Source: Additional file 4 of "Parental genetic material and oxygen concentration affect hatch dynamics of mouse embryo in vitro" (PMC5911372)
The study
The authors culture fertilized and parthenogenetic (chemically activated, no sperm) B6C3F1 mouse embryos in vitro in 5% or 20% oxygen. They test how oxygen, parental genetic material and the integrity of the zona pellucida (the glycoprotein shell around the embryo) bear on hatching, when the blastocyst leaves that shell.

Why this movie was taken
A sperm passes through the zona of a fertilized embryo but not of a parthenogenetic one, so the authors used a hypotonic test to compare the shells. Here fertilized embryos, cultured for 48 h (normally the morula stage; the matching figure gives 20% oxygen), were moved directly into a 20 µL drop of pure water under mineral oil and filmed at once on a Zeiss inverted microscope. Companion movies show parthenogenetic embryos. Single panel, greyscale transmitted light, no fluorescent marker; four embryos are in view at the start. No clock or scale bar is shown; frame interval and scale are not stated.

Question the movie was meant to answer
How do fertilized embryos and their zona respond to pure water, and does the response reveal anything about whether the zona is intact?

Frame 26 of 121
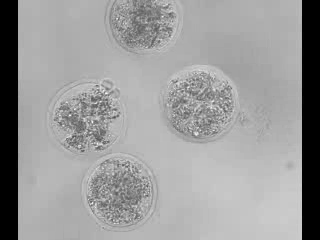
These are early mouse embryos, probably near the morula stage after 48 h of culture: blastomeres enclosed in the zona pellucida, a porous glycoprotein shell. Water and small solutes cross the zona freely, so it is no osmotic barrier; that is the job of each blastomere's plasma membrane. In pure water, water enters the cells faster than they can shed solute, so they swell against the zona and their membranes eventually rupture. The zona then acts as a mechanical restraint, and anything too large for its mesh should escape only through a gap, such as a path possibly left by the sperm.

The dim opening frames already show this response. Blastomeres swell into clefts and perivitelline space, most plainly in the lower embryo, whose side cleft fills by frame 26 while its zona hardly widens. A clear bleb pushes out of one spot on the right embryo by frame 16 and gives way to loose granules by frame 21, so membrane probably squeezed through a narrow gap and burst. Two clear vesicles, probably membrane blebs, appear on the edge of the left embryo from frame 19 and persist. Its granular cytoplasm has gathered into clumps with clear regions beneath the zona. The lower and upper embryos show no obvious leak yet. The early plume suggests a local opening, but not whether sperm or pressure made it.

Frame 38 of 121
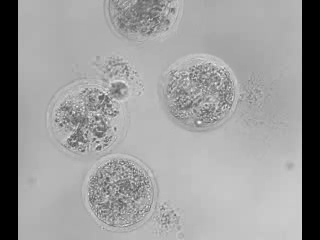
Swollen blastomeres are now pushing their contents out through small, fixed spots in the zona, and three of the four embryos are leaking. In the lower embryo, a clear bleb briefly protrudes through the shell and disappears, then granular cytoplasm streams from the same place, faster toward the end of the interval. Probably plasma membrane squeezed through a narrow gap, filled with water and burst.

The left embryo holds its two vesicles for most of the interval, then abruptly expels dense cytoplasm there at about frame 36. A granular cloud now lies outside, with a rounded, cytoplasm-filled bulge at the exit, while the clumps inside have shifted and separated. This fits pressure building behind a plugged opening until a membrane gave way. The right embryo also leaks in pulses: its plume thins until about frame 34, then a fresh puff leaves the same spot at frame 36 and thickens by frame 38. Successive blastomeres bursting, or an exit that clogs and clears, would both do this.

Each leaking zona stays round, so the failure is local. That would suit a sperm path, but a weak spot torn by pressure could look the same. The visible part of the upper embryo shows no leak.

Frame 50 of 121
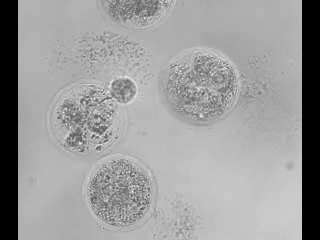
The left embryo is forcing cytoplasm through its narrow exit into a membrane-bound sac. The bulge grows quickly early in the interval, then more slowly, becoming a sharply outlined sphere about a third as wide as the embryo. Granules fill it, so it is receiving cytoplasm as well as water. Inside the zona, cytoplasm draws into a dark strand tapering toward the neck, as expected of flow through an opening much narrower than the sac. Its smooth outline suggests that membrane, perhaps stretched from a blastomere or resealed after the earlier burst, still holds this portion, while the cloud already released spreads and thins. A brief new granular patch beside the sac hints at a second release.

The right embryo sheds more granules from the same spot as clefts and rounded outlines emerge inside, probably as its contents loosen and draw apart. The lower embryo's plume mostly disperses. All visible zonae remain round, supporting local openings, but sperm path and pressure tear remain indistinguishable.

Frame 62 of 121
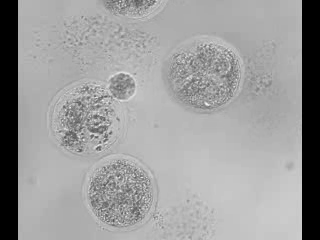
The fast, pressure-driven phase is giving way to slow redistribution. The left embryo's sac barely enlarges and stays smoothly outlined at the exit, so flow through the neck has nearly stopped. A tight membrane around trapped solute should keep taking up water and swell or burst in this drop, so the sac has probably become leaky to small solutes, or its contents are already very dilute. A plug at the neck could also stop the filling. Inside the zona, the dark clumps loosen and granules spread into formerly clear regions, as expected if broken blastomeres no longer confine their cytoplasm.

In the right embryo, the deep notch beneath the zona becomes shallower and a diagonal boundary appears across the mass, while one rounded outline persists, perhaps a swollen nucleus or a membrane-bound remnant. A few granules still sit at the lower embryo's exit while its older plume thins. The zonae stay round and no new exit opens, so release remains confined to the original sites, though their origin is still unresolved.

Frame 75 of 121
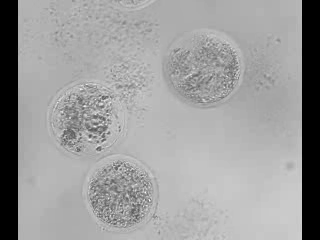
The left embryo's external sac loses its membrane barrier: its sharp outline disappears abruptly about midway through the interval, leaving a loose granular cloud at the exit. The granules spread to a patch wider than the sac, then thin slowly, as expected of rapid rupture followed by drift and diffusion. The last note's idea that the sac had become leaky now looks less secure. It may still have been taking up water until its stretched membrane failed, though membrane weakening without further swelling also fits. No large gush follows from inside the zona, so little driving pressure probably remained, or the neck was plugged.

In the right embryo, the contents draw away from part of the zona, widening the clear space, and the rounded outline fades. An internal membrane may have broken, but the embryo also drifts, so rotation or focus could hide it. The lower embryo's plume keeps dispersing. The fully visible zonae remain round despite the losses, so the shells outlast the cell membranes.

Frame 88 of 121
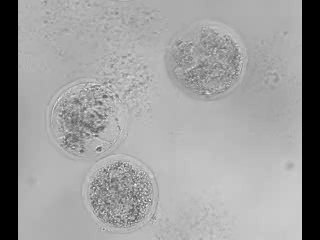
The left embryo still holds enough pressure to move its contents. Late in the interval, its cytoplasm shifts toward the old exit, and the clumps break into streaks that lead to the granular cloud outside. On the far side, a clear compartment enlarges, bounded by a thin curved line that looks like membrane. Probably a surviving blastomere or vesicle is still taking up water and pushing broken cytoplasm ahead of it, though outflow could equally have uncovered this region. The zona supports some remaining pressure, since it now measures a few percent wider than at frame 26 and has not slackened. The cloud outside hardly gains granules, so little has escaped so far and the exit is probably still mostly plugged. The last note's suggestion of little remaining pressure now looks wrong for this embryo.

In the right embryo, the notch deepens into a cleft and the mass separates into blocks, probably blastomere remnants losing contact, although slow drift or rotation may also expose the boundaries. A small ring in its plume may be resealed membrane. The lower embryo stays packed while its plume thins. No new exit appears and the zonae remain round, so any further release remains directed to the original site.

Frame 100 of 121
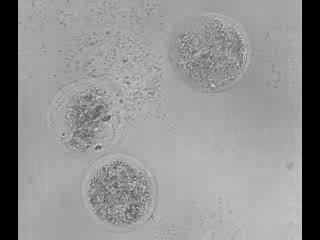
The left embryo moves slowly, then changes abruptly. For most of the interval its granules keep withdrawing from the side away from the exit, while its clumps, curved membrane and outside cloud alter little. At frame 98 the clear compartment collapses, and its thin boundary ends up as a curved outline set well inward from the zona. One dark fragment appears just beyond the exit and another at the zona beside it, while the largest dark clump stays inside. By frame 100 the cloud outside is richer in granules and the mass inside narrower. A membrane probably ruptured and a plug gave way, which supports the temporary-plug idea; the compartment's loss of volume may have been part of the discharge. How much left is uncertain, because the image loses fine detail at the same moment and a change of focus could exaggerate both effects.

The zona does not visibly collapse. It had kept its slightly widened outline up to frame 98, and the part still traceable at frame 100 may have drawn in a little, as lost pressure would allow. Water probably passes through the porous shell to replace the lost cytoplasm.

The right embryo's cleft looks less distinct as it drifts, so continued separation is not confirmed, and the ring in its plume loses its form. The lower embryo remains packed, with no new release evident.

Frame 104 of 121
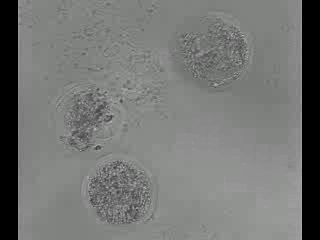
The left embryo is settling after its discharge rather than starting another. One dark fragment stays at the zona beside the exit, the larger dark clump stays inside the shell, and no fresh plume is seen, so the pressure behind the last release has probably been spent or blocked again. The remaining cytoplasm shifts slightly, with its lower clump spreading a little toward the zona. The thin curved outline beside it persists and now looks smaller and rounder. My earlier suggestion that this membrane ruptured is therefore less certain: it may have recoiled or resealed around a small remnant, though the picture is now being faded out and loses fine detail, so the shape is not secure.

The granular cloud looks slightly thinner, consistent with dispersal, but the fading may hide fine granules. The right embryo keeps its deep notch and cleft, and the lower one stays packed; neither shows a new leak. The zonae still hold their general outline.

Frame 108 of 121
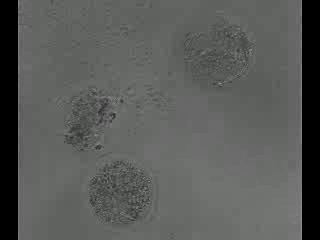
The left embryo stays spent: no new plume can be seen at its exit, and the dark fragment at the zona and the dark clump inside the shell hold their places. The cytoplasm left inside keeps the same elongated, clumped shape instead of spreading into the clear space around it, although its confining membranes have probably failed. Cytoskeleton and aggregated organelles likely bind it into a loose gel, so only pressure, not diffusion, moves it in bulk.

The thin curved outline beside this mass fades early, while the zona is still visible. The membrane remnant may have broken or slackened, and no discharge accompanies the loss, but so fine an edge would also be the first thing lost as the picture fades and its detail coarsens.

By the end the left zona is almost invisible too. The whole film is being faded out and neighbouring shells fade as well, so this is not evidence that the zona dissolved. The right embryo keeps its notch, and the lower one remains packed, with no fresh leak visible from either.

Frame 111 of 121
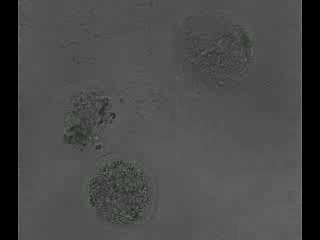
None of the embryos shows a new release that can be detected, and the left one stays mechanically quiet. The dark clump near the old exit keeps its place inside the shell and the elongated cytoplasmic mass holds its shape, as expected if the pressure behind the last discharge is still spent or blocked. The lower embryo remains densely packed inside a faintly visible zona, even though it leaked earlier. Its exit has probably been plugged by cytoplasm or membrane, or too little pressure remains to push more out; being packed does not show that its cells are intact.

The right embryo's granules and notch suddenly become harder to make out and curved outlines appear in its mass, but the whole image is fading and losing fine detail, so this is not good evidence of further lysis. The thinning of the left embryo's cloud is uncertain for the same reason. These frames add nothing on whether the openings came from sperm or from pressure.

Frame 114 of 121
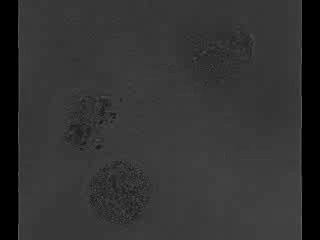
The embryos show no further response that can be trusted: no new plume or bleb appears, and the left embryo's clumped cytoplasm and dark fragments stay where its last discharge left them. Its remaining contents are probably still held together as a loose gel, with too little pressure, or too firm a plug, to move them.

The lower embryo keeps a round, evenly granular mass, while the left one is reduced to an irregular remnant. The same water has therefore emptied the two to very different degrees, perhaps because their openings differ in width, plug differently or sit beside different numbers of ruptured blastomeres. The zona itself can no longer be judged in either.

The right embryo seems to lose much of its granular mass, and the curved outlines noted earlier do not persist, but the picture is fading to dark, so neither change is evidence of lysis or emptying.

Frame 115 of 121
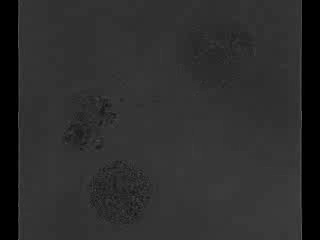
The embryos do not visibly change over this single-frame step. The left embryo's two main cytoplasmic clumps and the smaller dark pieces inside its shell stay where they were, and the lower embryo keeps its round, densely granular mass, with no new plume or bleb from either. That stillness fits remnants with little driving pressure left, or with plugged exits, but one frame is too short to tell a spent embryo from one pausing between discharges, as the left one did before.

The right embryo's remaining granules grow fainter and the clear area in the left remnant looks slightly wider, but the whole picture is still fading to dark, so neither shows further lysis or loss of contents. The zonae cannot be seen well enough to judge, and nothing here bears on whether sperm or pressure made the openings.

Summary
Each blastomere's plasma membrane is the osmotic barrier. The porous zona is a mechanical restraint. In pure water the blastomeres swell and rupture, and pressure drives cytoplasm through local openings in the shell. Times are frame numbers, as the movie has no clock.

The right embryo put out a clear bleb by frame 16 and was shedding granules by frame 21; the left carried clear vesicles from frame 19. By frame 38 three of the four had released granular cytoplasm. The left then filled a smooth, probably membrane-bound sac at its exit, which burst at frame 67. Its cytoplasm shifted toward the same exit late in frames 75–88, and a further discharge, of uncertain size, came at frames 98–100. The right leaked in pulses, renewed at about frame 36, and its contents separated into blocks. The lower leaked early but stayed densely packed. The upper, only partly in view, showed no leak before drifting out. The zonae stayed round while visible; the film's fade-out from frame 100 increasingly hides further change.

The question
The movie answers partly. Embryos lyse, and three of four expel cytoplasm through local, fixed sites. Those zonae therefore had openings wide enough for granules, which the intact mesh should block: reported zona pores are about 50–182 nm (PMC12652338).

This movie alone does not show whether the openings existed beforehand. A sperm path fits, but so does a weak spot torn by pressure. The companion movies favour an existing opening. Parthenogenetic embryos in water lose their cell outlines but release no visible cytoplasm, and one shell widens by about 15%. In the movie of parthenogenetic embryos drilled with a 5 µm breach, embryos produce the same clear blebs, plumes and an external sac that bursts. One embryo there did not visibly leak, so the upper embryo's lack of leakage is inconclusive. Few embryos are shown, and shells weakened differently by fertilization and activation remain possible; no sperm path is seen.

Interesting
First, the left and right embryos released their contents in bursts separated by pauses. Exits may plug and clear, or blastomeres may burst one after another. The bursts are clear; the cause is uncertain. A burst sac also follows a known drilled hole, so bursts do not require a fresh tear. Membrane dye and faster imaging at the exit would separate these.

Second, the left zona widened only about 4–5% from frame 26 to frame 98, and the lower one hardly at all, whereas an unbreached parthenogenetic shell stretched much more. A leak may vent pressure before the shell stretches, or the shells may differ in stiffness. I am moderately sure of the sizes, less of the reason. Measuring diameter from before water contact, with micropipette tests of stiffness, would tell.

Third, embryos in one drop emptied very unequally: the left became a remnant while the lower stayed packed. Opening width, plugging, or cell number and junctions could differ. The difference is clear, its cause a guess. Staging embryos, adding a viability dye and imaging the zona by electron microscopy would help.

